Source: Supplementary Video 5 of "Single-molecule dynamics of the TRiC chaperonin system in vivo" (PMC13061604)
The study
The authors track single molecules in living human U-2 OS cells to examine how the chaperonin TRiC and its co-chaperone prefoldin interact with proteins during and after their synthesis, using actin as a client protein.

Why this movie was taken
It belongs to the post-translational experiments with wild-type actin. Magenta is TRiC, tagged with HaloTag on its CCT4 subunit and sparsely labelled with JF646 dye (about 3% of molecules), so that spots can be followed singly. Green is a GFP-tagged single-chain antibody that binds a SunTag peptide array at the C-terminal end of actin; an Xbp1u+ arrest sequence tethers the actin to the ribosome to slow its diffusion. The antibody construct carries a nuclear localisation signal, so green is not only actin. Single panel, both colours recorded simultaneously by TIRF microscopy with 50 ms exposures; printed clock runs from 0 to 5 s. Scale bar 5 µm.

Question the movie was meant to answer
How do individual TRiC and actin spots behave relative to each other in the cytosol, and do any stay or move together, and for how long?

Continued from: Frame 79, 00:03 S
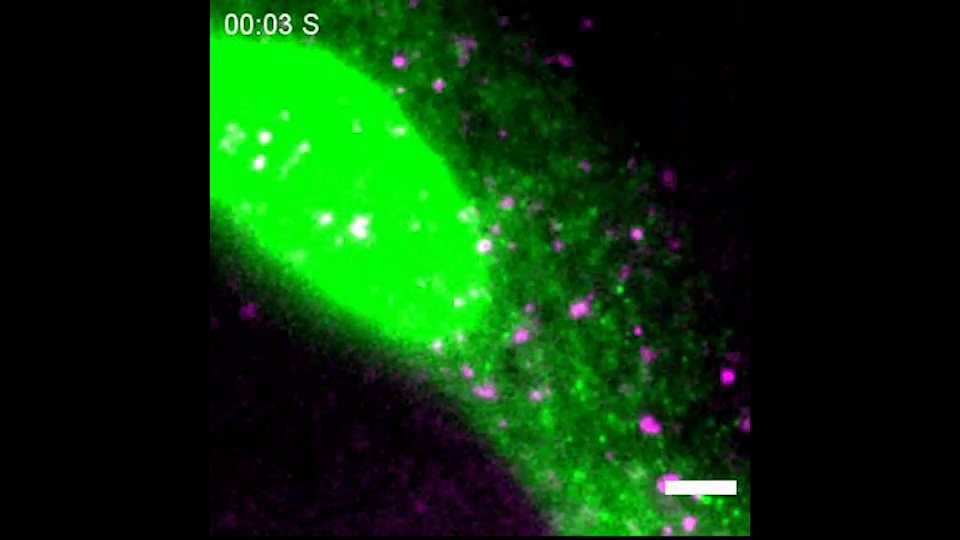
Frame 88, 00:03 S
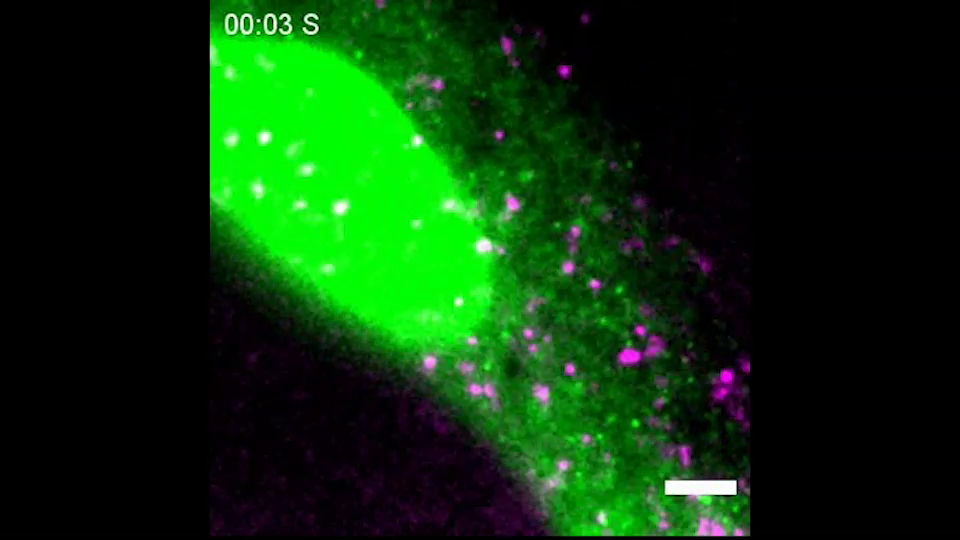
TRiC keeps its one lasting partner and only touches other actin candidates. In the cytosol beside the nucleus the pair persists through this roughly 0.3 s, still within about 0.4 µm, for about 1.35 s in all. Its TRiC stays bright while the actin fades toward the haze, so bleaching or defocus may soon hide the chain even if it remains bound.

The clearest brief contact comes early, in the thin cytosol well away from the nucleus. An actin punctum there turns pale for two distinct exposures, as if TRiC overlaps it, with a brighter TRiC about 1 µm away. The pale spot then fades, and a bright TRiC, perhaps the same one, appears over a micrometre away without it. That fits a visit of about 0.1 s or a chance overlap.

The brightest actin candidate stays within about 0.2 µm, with no labelled TRiC settling on it.

TRiCs in the thin cytosol and at the antibody-poor edge keep their sites without clear actin. Bright TRiC gathers within 2 µm of the thin-cytosol spot by the end. Its elongated signal suggests several molecules, and no actin punctum marks a shared client, so this may simply be crowding.

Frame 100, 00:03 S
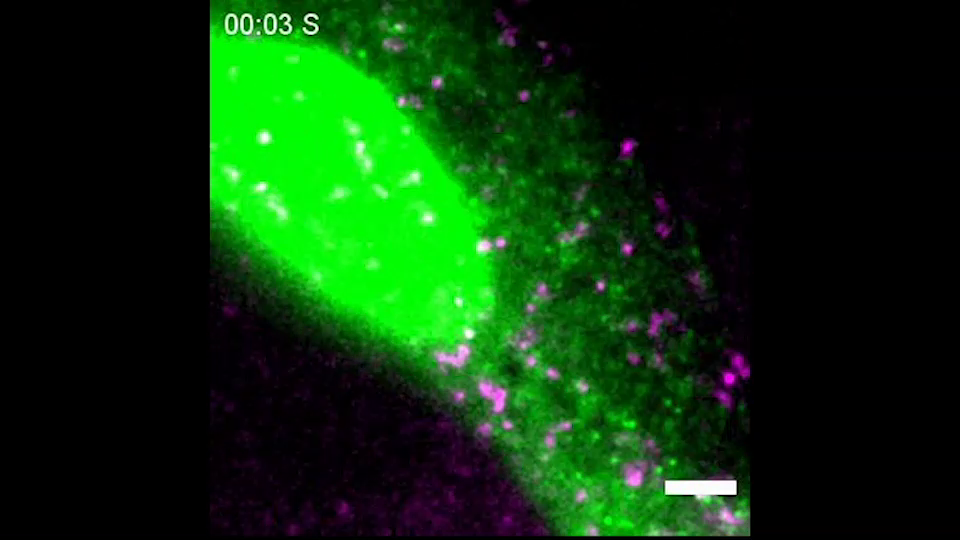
TRiC still holds beside its actin partner near the nucleus, and elsewhere passes tethered actin without settling. Through this roughly 0.5 s the pair's TRiC stays within about 0.3 µm of the actin site, completing about 1.85 s together. Its actin is now only a faint, intermittent rise above the haze, so the later part of the association is less certain.

The brightest actin candidate stays within about 0.4 µm but dims markedly by the end, probably by bleaching or defocus. No TRiC settles on it, so passing TRiC there looks more like chance crossing than binding. Another actin punctum nearer the cell edge keeps its site over the last three exposures, also without labelled TRiC.

The bright TRiC gathered in the thin cytosol changes shape at every exposure, smears out and ends dimmer and more scattered, supporting crowding rather than a stable assembly. The held TRiC beside it wanders within about 0.5 µm without actin, looser than before, so it is probably on a slow carrier rather than stuck to the glass.

In the current frame, a pale overlap in the actin-rich cytosol may be a new TRiC–actin contact, but one clear exposure cannot establish binding.

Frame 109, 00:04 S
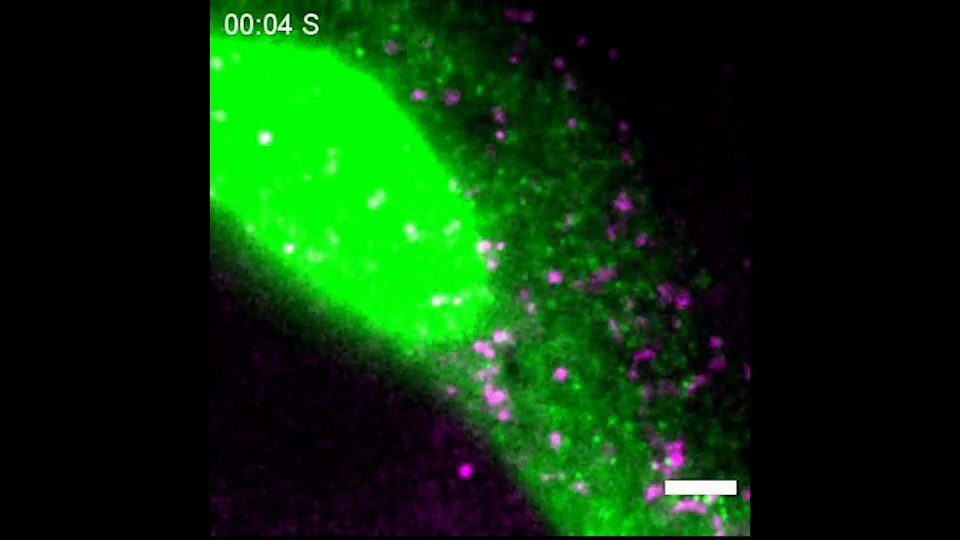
TRiC leaves its long-held actin beside the nucleus. Early in this roughly 0.3 s its signal drops and shifts about half a micrometre, returns dimmer within about 0.2 µm of the actin site for two exposures, and is then gone, while faint actin remains at the site. The hold therefore lasted nearly 2 s. Because actin stays, TRiC release without loss of the anchor is likely, though bleaching, or a second TRiC in the last exposures, could look similar.

The actin punctum that had been brightest is now barely above the haze. The pale overlap flagged last time is gone by the next new exposure. Around another bright, anchored actin in the actin-rich cytosol, a TRiC comes within about 0.7 µm, smears, and has moved away by the later exposures. That fits weak sampling or chance passage.

Nearer the cell edge, TRiC gathers late around another anchored actin punctum, often within 1 µm, but its changing shape suggests several molecules rather than one complex.

Bright TRiC at the antibody-poor edge disperses partway through, and the spots seen there later lie about 2 µm away, so I cannot confirm that the hold there continues. TRiC at the nuclear margin stays held. No pair travels together.

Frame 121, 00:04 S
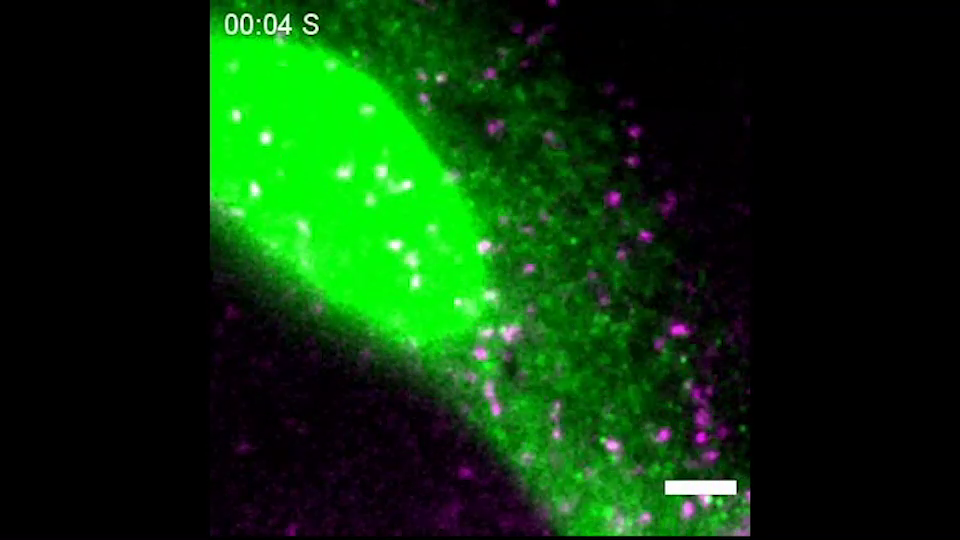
TRiC makes brief contacts with one anchored actin near the thin cell edge, but does not stay. Over this roughly half second that actin punctum keeps its site within about 0.3 µm. It turns pale midway for two exposures, then is distinct again. Late on, a bright TRiC lies against it, centred about 0.9 µm away, and the next exposure leaves only dim TRiC signal close by. In the current frame a dim actin signal remains. This fits weak repeated sampling, but a crowd of TRiC close by makes chance crossings likely.

That crowd stretches into a column about 3 µm long, then separates into spots, confirming several molecules rather than one complex.

In the actin-rich cytosol, one TRiC lands squarely on an anchored actin, within about 0.1 µm, for a single exposure and is gone in the next, leaving actin in place. Other actin puncta nearby hold their sites for several exposures without labelled TRiC, then dim. TRiC at the nuclear margin remains held.

Beyond the cell border, a fixed TRiC-channel spot drops abruptly to near background, and a faint signal returns, suggesting dye blinking rather than permanent bleaching.

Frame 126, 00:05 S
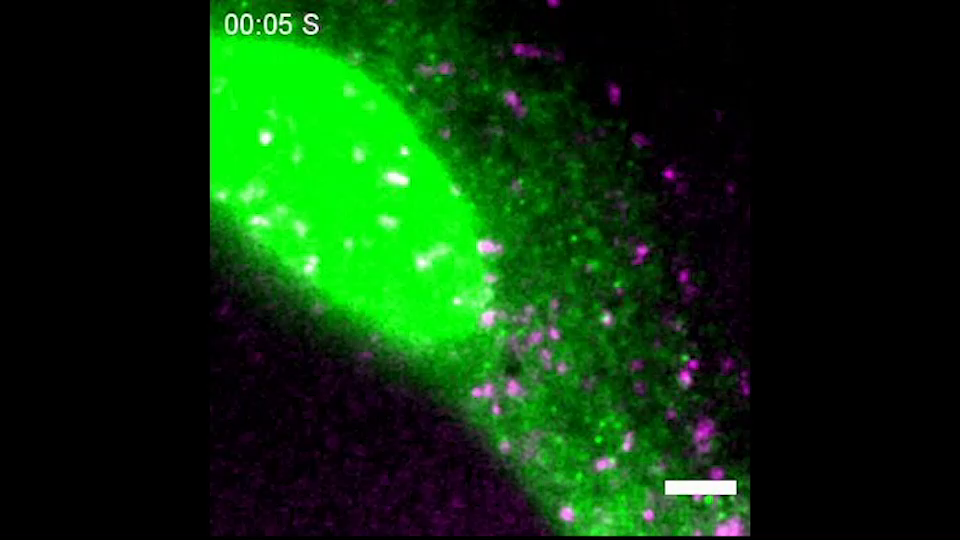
TRiC closes on one actin and lands on another, and neither contact shows shared movement. In the cytosol midway between nucleus and cell edge, TRiC first lies about 1 µm from a faint actin site. It is then within about 0.7 µm for two exposures as the actin brightens, and overlaps it, within about 0.2 µm, in the last two, including the current frame. TRiC is therefore probably engaging the tethered chain, but only 0.1 s of true overlap is recorded, and slow crowded passage or exchange between TRiCs remains possible.

In the actin-rich cytosol below, a bright TRiC moves about 1 µm onto an anchored actin punctum, overlaps it within about 0.4 µm for three exposures, then begins to slide off. Actin stays within about 0.2 µm of its site throughout, so this is TRiC visiting a fixed chain rather than a travelling pair.

Actin reappears close to the site of the punctum that had been brightest, with TRiC passing within about half a micrometre but not settling. Near the cell edge, TRiC touches another anchored actin early and two lie beside it now, with no sustained overlap.

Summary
TRiC folds actin inside an ATP-driven chamber. Here actin chains stay anchored to slow ribosomes, while TRiC can sample them from the cytosol. Throughout the 5 s, most labelled TRiC roamed so fast that neighbours could not be matched between 50 ms exposures. Actin candidates usually kept within 0.2 to 0.4 µm of their sites, as ribosome tethering predicts; the brightest did so for about 4 s before dimming.

A probable TRiC–actin pair near the thin cell edge lasted about 1 s in the first part of the movie, with its actin weakening toward the end. At just over 1 s, TRiC landed on a bright actin punctum for about 0.15 s, and actin remained unchanged afterwards. Shortly after 2 s, TRiC arrived on a faint anchored actin in the cytosol beside the nucleus and stayed nearly 2 s before leaving, with actin still at the site. Most other contacts lasted one or two exposures. In the last fifth of a second, TRiC visited one fixed actin and closed on another. Several TRiCs were held as long without distinguishable actin.

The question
The movie answers this partly. TRiC mostly moves independently of actin, and about nine in ten close approaches last no more than two exposures (50 to 100 ms). Leaving out the two long pairs, and allowing for slight carry-over of TRiC signal into the actin channel, such approaches are about as frequent as when actin is compared with TRiC from other times, so they need not be binding. The two long pairs, about 1 s and nearly 2 s, are the best candidates for real association. In the second, TRiC arrived at an actin that was already there and actin outlasted it, as release from a tethered chain would look, although for much of the hold their centres sat about 0.3 µm apart. Shared movement is not established: these pairs shifted only a few tenths of a micrometre, and the late visit in antibody haze was TRiC moving onto a fixed actin. Binding times cannot be derived from so few events, and unlabelled TRiC hides most encounters.

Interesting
TRiC signal stayed at nearly the same sites at the nuclear margin and at one place over the nucleus in almost every exposure. This could be TRiC bound to nuclear or perinuclear structures, or stuck dye. I am confident of the persistence, not the cause. Nuclear-envelope labelling, focal sectioning and a HaloTag-only control would separate these.

In the thin cytosol, TRiC drifted and then nearly stopped at about 2 to 3 s, and another was held at the antibody-poor edge for about 2 s, both without visible actin. They may have been bound to unlabelled clients on ribosomes or to other slow structures. I am confident they were slowed, less so of why. A ribosome label, and puromycin to release nascent chains, would test this.

Beside the nuclear tip, an antibody-poor gap of roughly 1 µm persists throughout. It may be a lipid droplet or vesicle excluding cytosol. TRiC was not clearly more frequent within 2 µm of it than in comparably hazy cytosol, so there is no sign that it recruits the chaperonin. Organelle dyes could identify it.

